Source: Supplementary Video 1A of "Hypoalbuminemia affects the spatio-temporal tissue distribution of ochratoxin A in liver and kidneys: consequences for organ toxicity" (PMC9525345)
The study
The authors use two-photon intravital imaging of livers and kidneys in anaesthetised mice with normal, reduced or no serum albumin, to follow how ochratoxin A (OTA), which binds albumin strongly, distributes in the tissue.

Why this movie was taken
It is one of three liver recordings, one per genotype. By file order this should be the wild-type mouse with normal albumin; no genotype is printed in the frames. Red is TMRE, a dye for mitochondrial membrane potential, injected about 10 min before recording to show tissue morphology. Blue is the autofluorescence of OTA; frames before OTA also record basal tissue autofluorescence. OTA (5 mg/kg) is given as a tail vein bolus about 20 s after recording starts. The compartments the authors measure are sinusoids (blood capillaries), hepatocyte cytoplasm and bile canaliculi. Single panel; printed clock 0.0 to 120.2 min; scale bar 50 µm.

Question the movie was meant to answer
In which liver compartments does the OTA signal appear, when, and how does it change over time?

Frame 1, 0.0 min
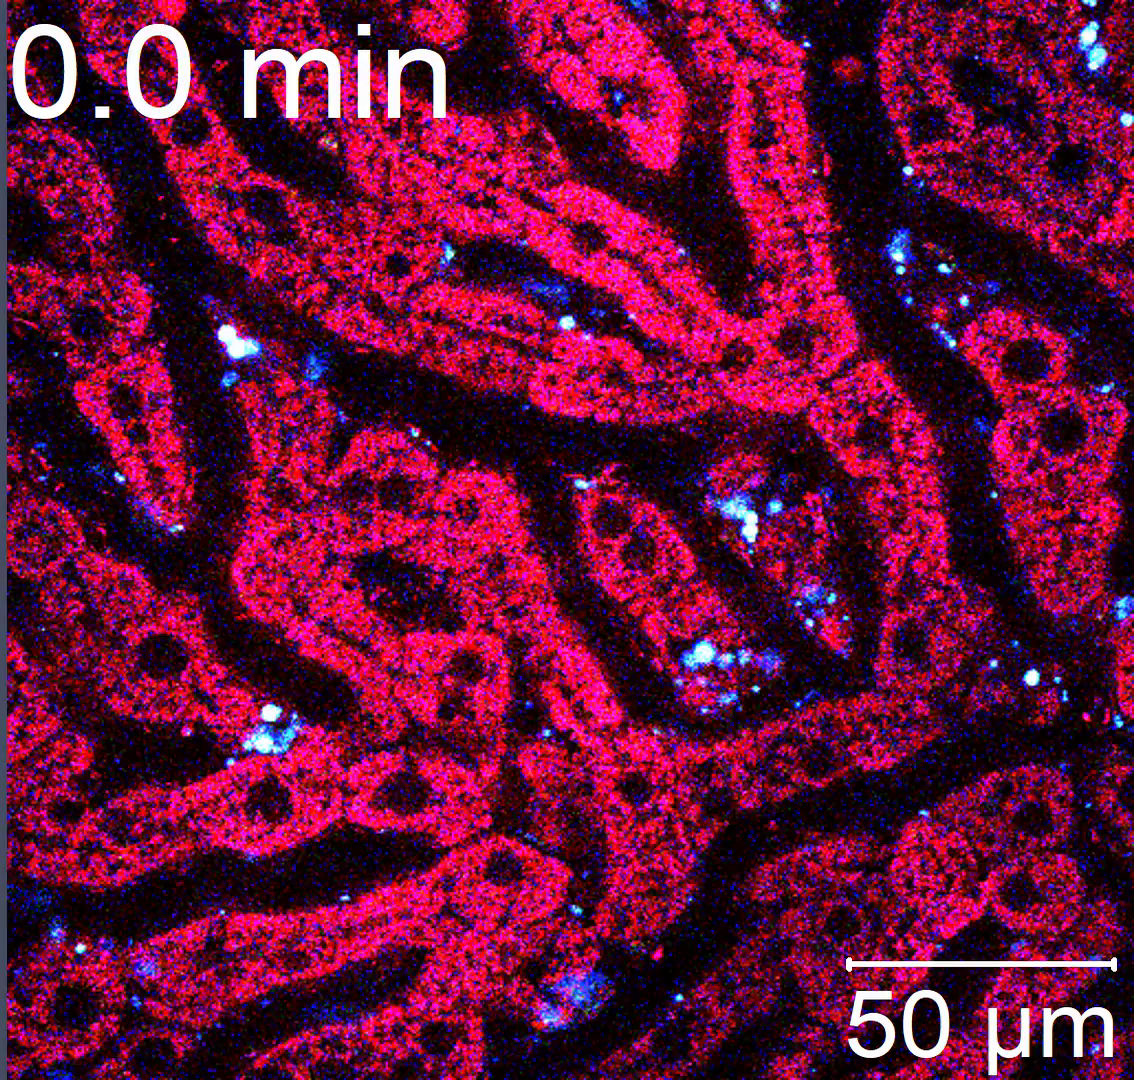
The liver is arranged here as plates of hepatocytes separated by sinusoids, the capillaries whose fenestrated walls let plasma and its albumin reach the cells. Hepatocytes normally take up organic anions such as OTA across the sinusoidal membrane and can export them or their metabolites across the apical membrane into bile canaliculi, the narrow channels between neighbouring cells. OTA binds albumin tightly, so in a presumably wild-type mouse most of the toxin should circulate bound. The experiment asks how long it stays in blood, how fast it enters hepatocytes and whether it reaches bile.

This is the state before the bolus. The hepatocytes hold TMRE in a dense granular cytoplasm that spares the round nuclei, some paired in one cell, so their mitochondria are polarised and the tissue looks healthy. The sinusoids are almost empty of signal, which gives a clean plasma baseline, and no canaliculi stand out in the OTA channel. That channel already carries a substantial cytoplasmic signal, about four times that of the sinusoids on the display scale. NAD(P)H is the likely main source, perhaps with some TMRE spillover, and this background will make slight uptake hard to see. Bright droplet clusters lie along the sinusoid borders. With no toxin yet given, they are autofluorescence, probably vitamin A droplets in stellate cells, although Kupffer cell lysosomes could contribute. They must not be counted later as OTA uptake.

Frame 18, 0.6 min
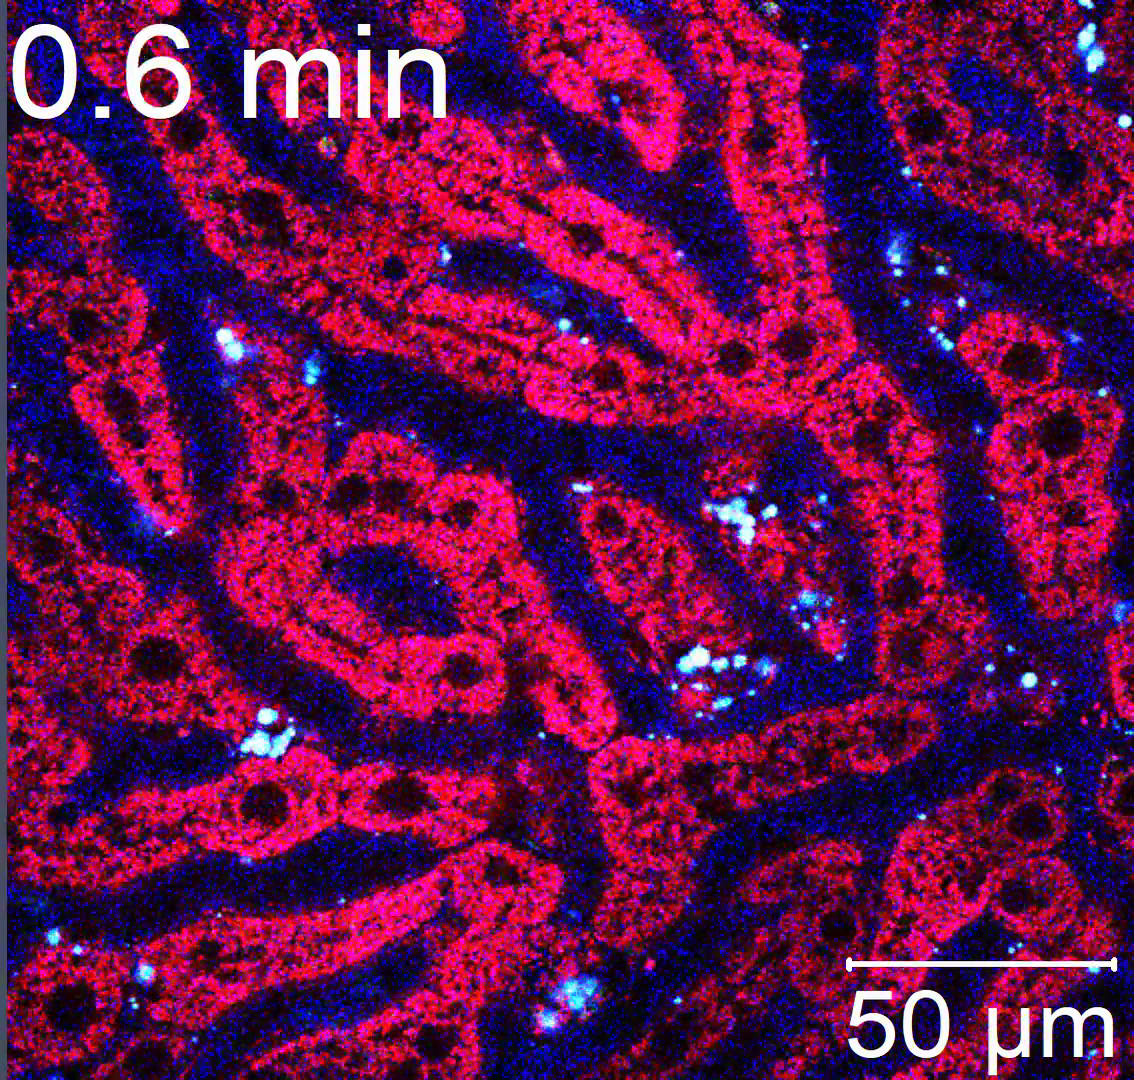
The bolus has reached the liver, and OTA is in the blood but not yet detectably in the cells. The sinusoids are still dark at 0.3 min, some carry OTA signal at 0.4 min, and by 0.5 min it has spread through the network, including the cross-cut lumen ringed by hepatocytes. Neighbouring sinusoids fill a few seconds apart, probably because blood reaches them by routes of different length and flow.

At 0.6 min the OTA signal still follows the vessels, with no clear rise in hepatocyte cytoplasm or nuclei and no canaliculi standing out. Albumin binding probably helps hold the toxin in plasma by leaving little free OTA for uptake, although so early, uptake may simply be too small to see. Albumin is also known to brighten OTA fluorescence, so plasma signal reflects binding as well as concentration.

TMRE stays granular in hepatocytes, showing no evident loss of mitochondrial potential. The bright droplet clusters do not clearly gain signal as OTA arrives, supporting their reading as autofluorescence.

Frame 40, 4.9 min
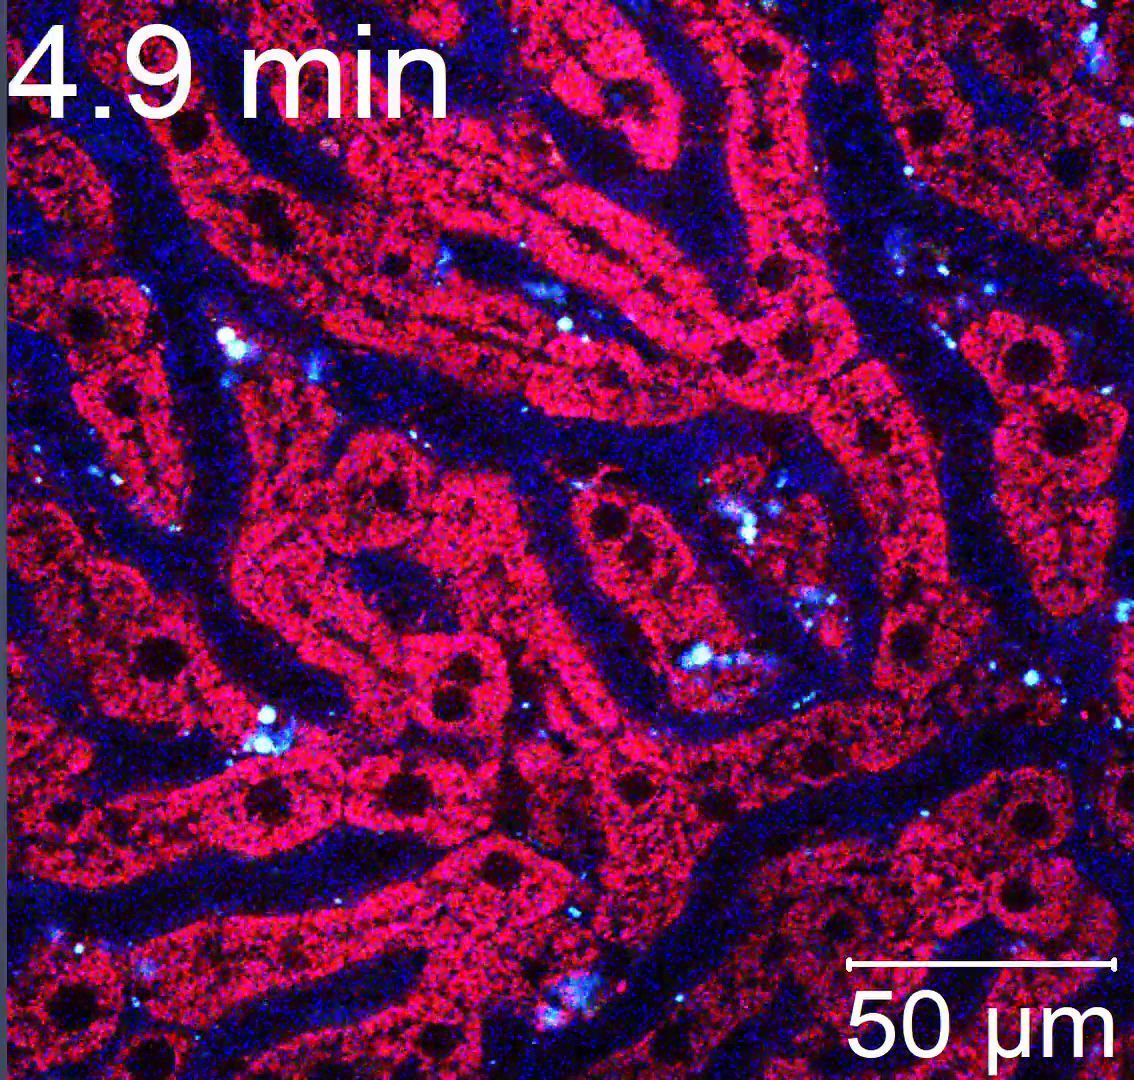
OTA stays mainly in the blood over these four minutes. The sinusoids keep a clear OTA signal from 0.6 to 4.9 min, whereas hepatocyte cytoplasm shows no convincing rise, nuclei stay dark, and the borders between hepatocytes show no bright canalicular lines. Blood passes through a sinusoid in seconds, so sustained signal means that recirculating plasma still carries toxin and the liver has not cleared it in the first passes. This fits a large albumin-bound reservoir that releases little free OTA to hepatocyte uptake carriers. It does not rule out slow uptake: strong TMRE could mask a small cytoplasmic gain, and OTA inside cells may fluoresce less than on albumin.

Hepatocytes keep granular TMRE, so there is no sign of early mitochondrial depolarisation. The ringed sinusoid looks smaller and new nuclei appear between 1.2 and 2.6 min, but the optical plane has shifted, so this is not evidence of constriction; the dimmer droplet clusters probably share that cause.

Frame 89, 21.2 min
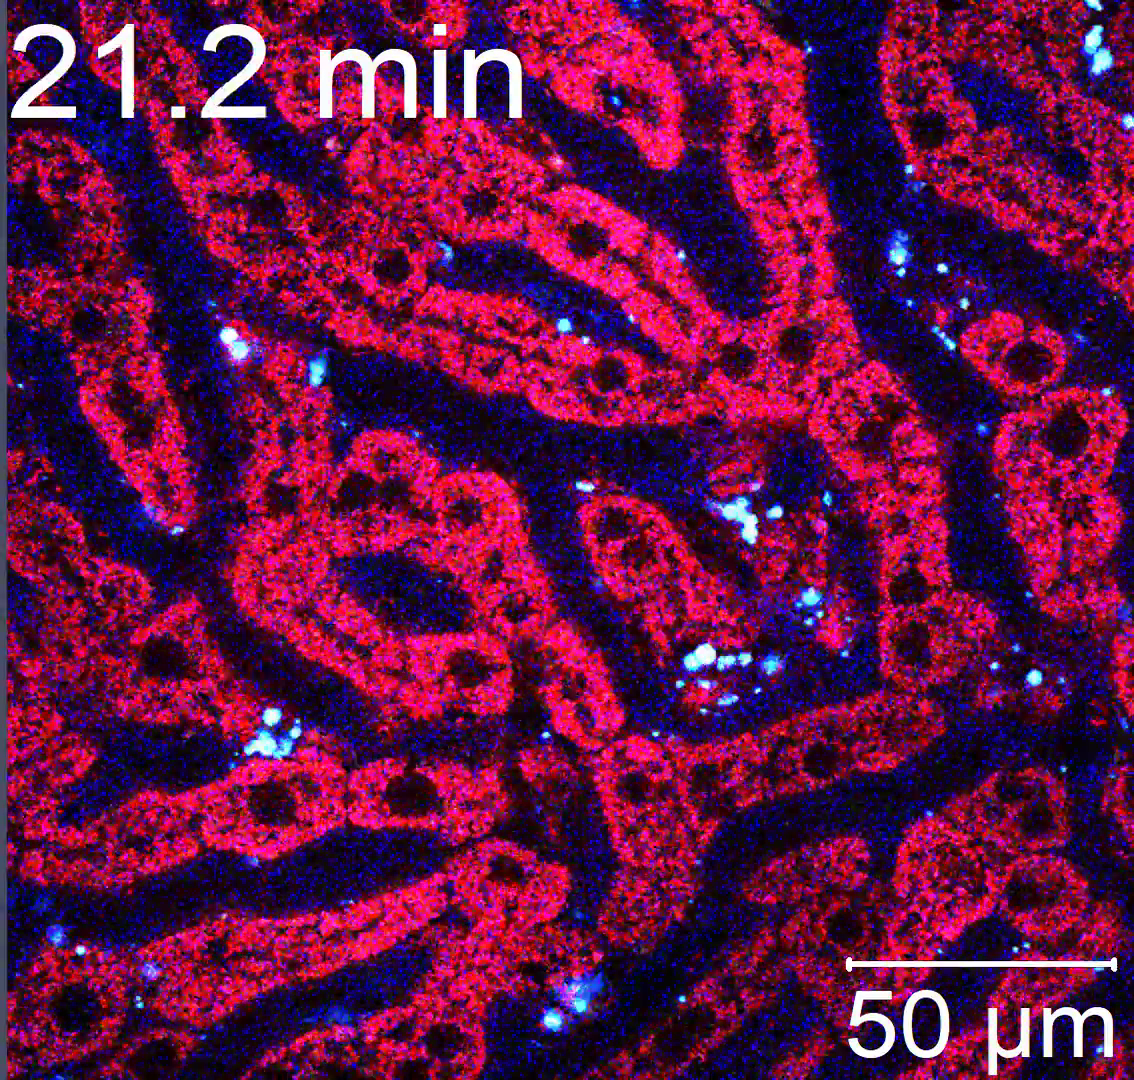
OTA remains mainly in the blood at 21.2 min, but the plasma pool has begun to fall. The sinusoidal signal above its pre-injection level drops by about a sixth from 4.9 to 21.2 min on the display scale, as a gradual drift rather than a sudden loss. The basal OTA-channel signal of the hepatocytes stays level meanwhile, so a deeper plane or general bleaching is unlikely to explain the whole fall. Slow movement of toxin into tissues throughout the body probably does.

Hepatocytes show no matching gain in OTA, and their nuclei stay dark. The thin TMRE-poor lines along the middle of some plates, probably canaliculi or cell borders, do not light up, so OTA is not visibly concentrating in bile. Albumin retention remains the likeliest explanation, because uptake draws on the small free fraction.

Hepatocyte mitochondria stay granular and TMRE-loaded, so they remain polarised. A third, unassigned detection channel has begun to rise slowly in their cytoplasm, by about a quarter since 4.9 min. It does not match plasma OTA and its source is unknown. By 21.2 min the droplet clusters look sharper and new nuclei appear, marking a focal shift after 18.6 min; the droplets have probably come into focus rather than taken up toxin.

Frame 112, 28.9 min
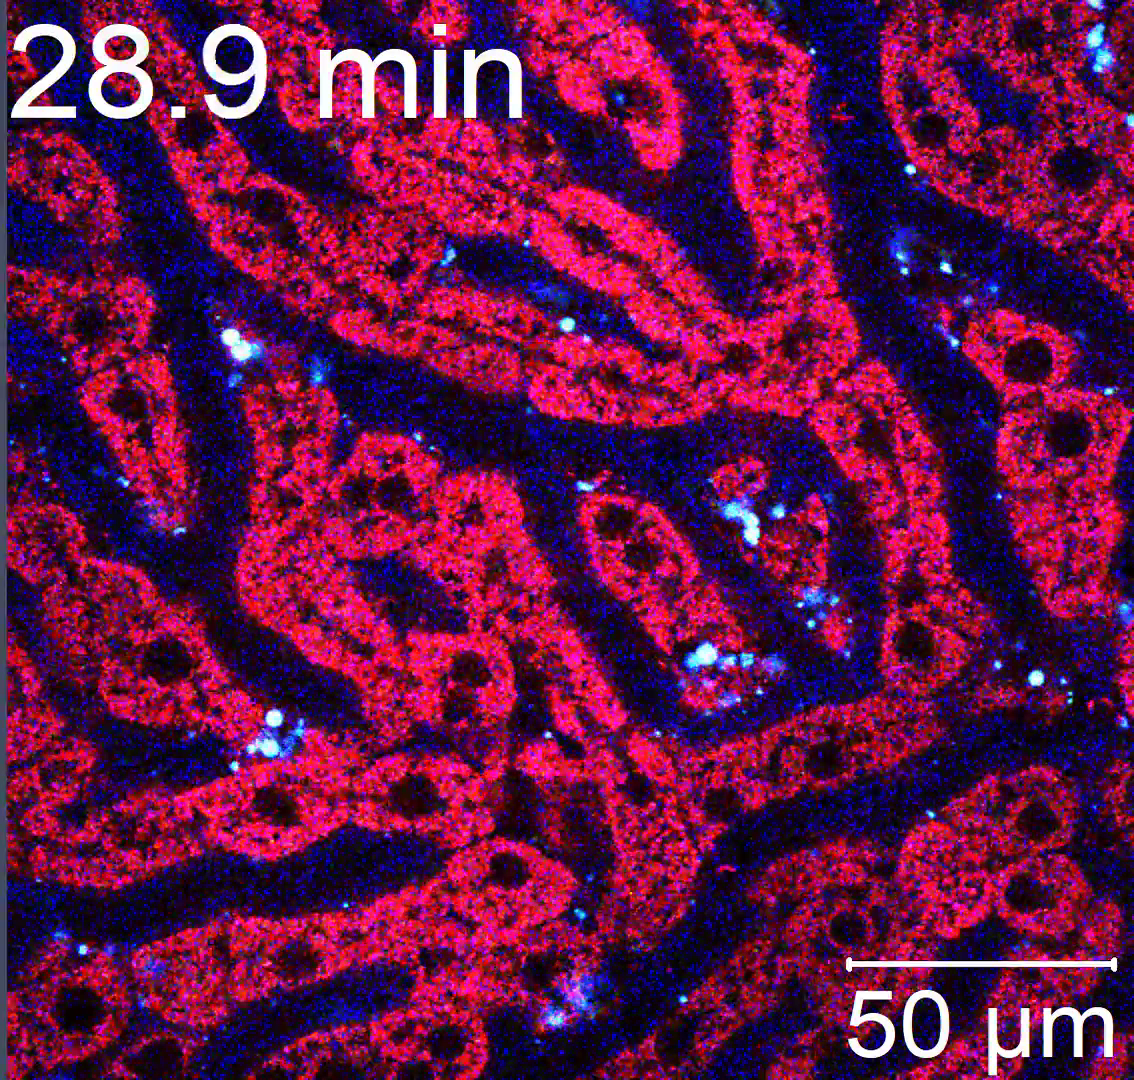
OTA is still circulating in the blood nearly half an hour after the bolus, and the liver shows no new compartment for it. The sinusoids keep a diffuse OTA signal with no fall from 21.2 to 28.9 min that stands out from frame-to-frame noise, so the earlier decline has slowed. Such persistence fits a reservoir of albumin-bound toxin, with little free OTA available to hepatocytes at any moment.

Hepatocyte cytoplasm shows no convincing OTA gain, nuclei stay dark, and the TMRE-poor midlines of the plates remain unlit. Low-level uptake or export into bile could still go unseen against the basal cytoplasmic signal.

The mitochondria remain granular, and their TMRE is no lower than at 21.2 min, so there is no sign of depolarisation. What makes the cytoplasm look more speckled is the unassigned third channel, which keeps rising there. The plane shifts mainly after 27.6 min, when several nuclei change together and the ringed sinusoid is cut smaller; neither is a cellular response.

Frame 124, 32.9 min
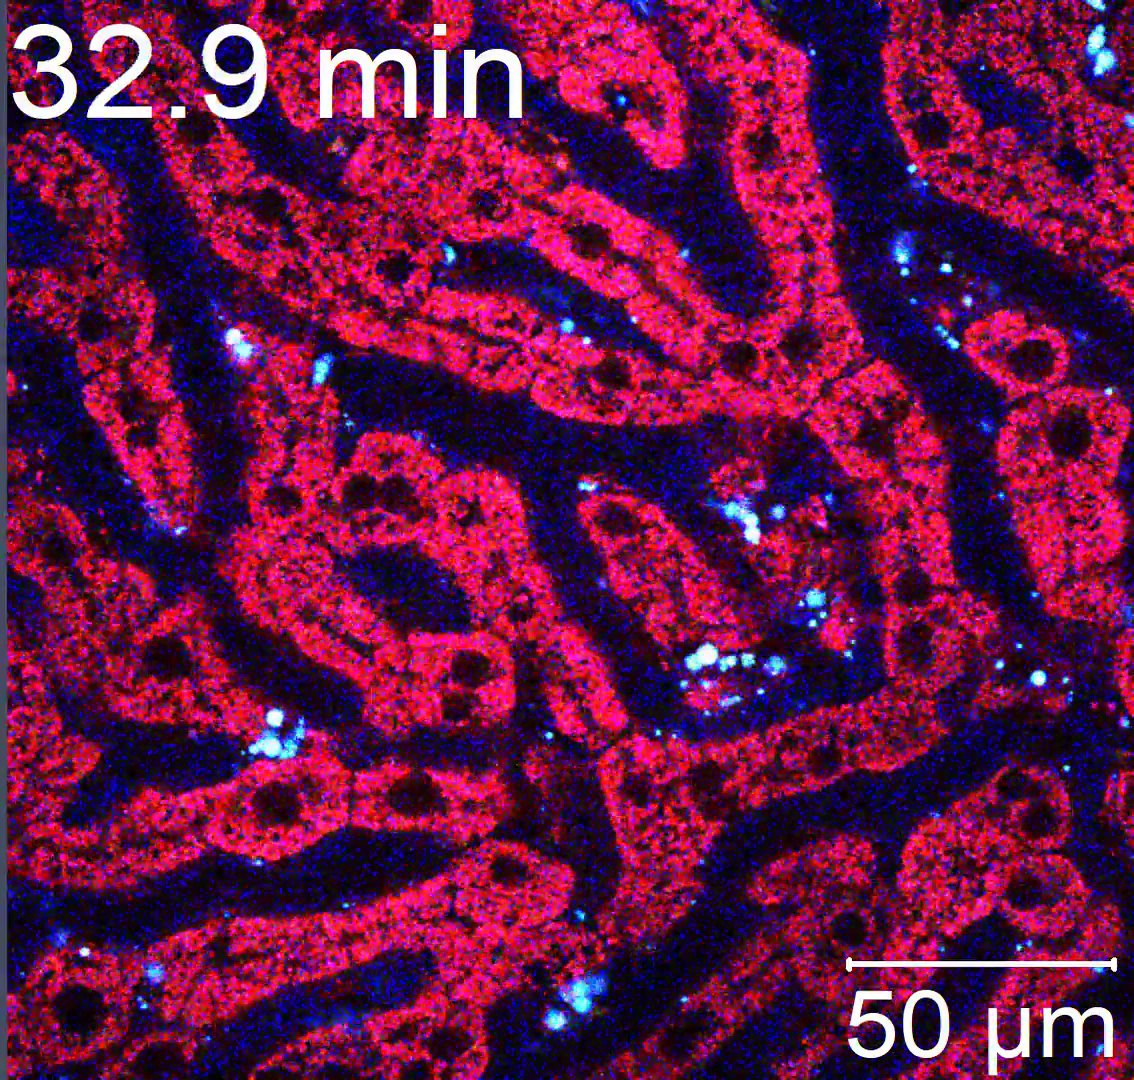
OTA stays in circulation over these four minutes, and its distribution does not visibly change. The sinusoids keep a faint, diffuse OTA signal, with any further dimming no larger than the variation between neighbouring frames. The plasma pool is therefore still turning over slowly, as expected if albumin holds most of the toxin.

Hepatocytes show no convincing OTA gain, and their nuclei stay dark. More TMRE-poor midlines and cross-borders are now resolved within the plates. Some probably contain canaliculi, yet none lights up, which weakens the idea that concentrated OTA in bile was missed only because of the plane. Low-level secretion remains possible.

The mitochondria keep their granular TMRE, with no sign of depolarisation. The ringed sinusoid widens gradually while nuclei come into view and droplet clusters sharpen, so the optical plane has moved again. Its reopened profile supports the earlier view that its narrowing was not constriction, and the sharper droplets need not mean toxin uptake.

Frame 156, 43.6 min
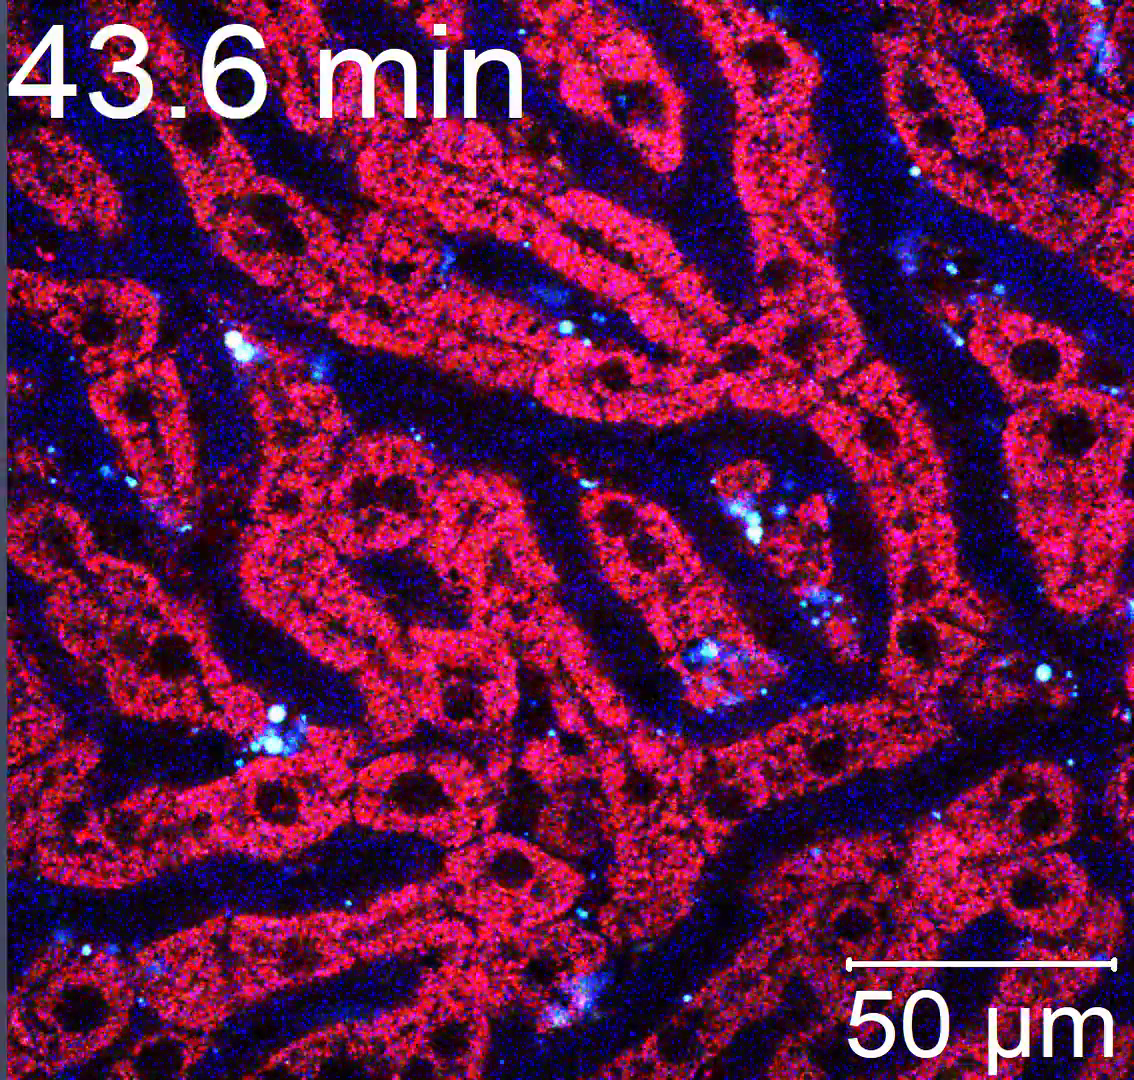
OTA is still circulating at 43.6 min, and no second liver compartment has filled. The sinusoids keep a diffuse OTA signal with little change over these eleven minutes; a small gain in the last frame comes with a shift of the optical plane. Taken from 4.9 min, the plasma signal above its empty baseline is down by about a quarter. The loss has therefore slowed after an early, faster phase, as expected when free toxin spreads into tissues and the albumin-bound pool then drains slowly.

Hepatocytes carry scattered OTA-channel specks among the TMRE, but their mean signal in that channel stays at its basal level, so uptake is either small or balanced by loss. Nuclei stay dark, and the TMRE-poor midlines and cell borders remain unlit, giving no sign of concentrated OTA in bile.

Mitochondria still hold granular TMRE, so hepatocytes remain polarised, while the unassigned third channel continues its slow rise in the cytoplasm. The changed nuclei, smaller ringed sinusoid and altered droplet clusters appear together after 41.9 min, marking tissue movement rather than a cellular response.

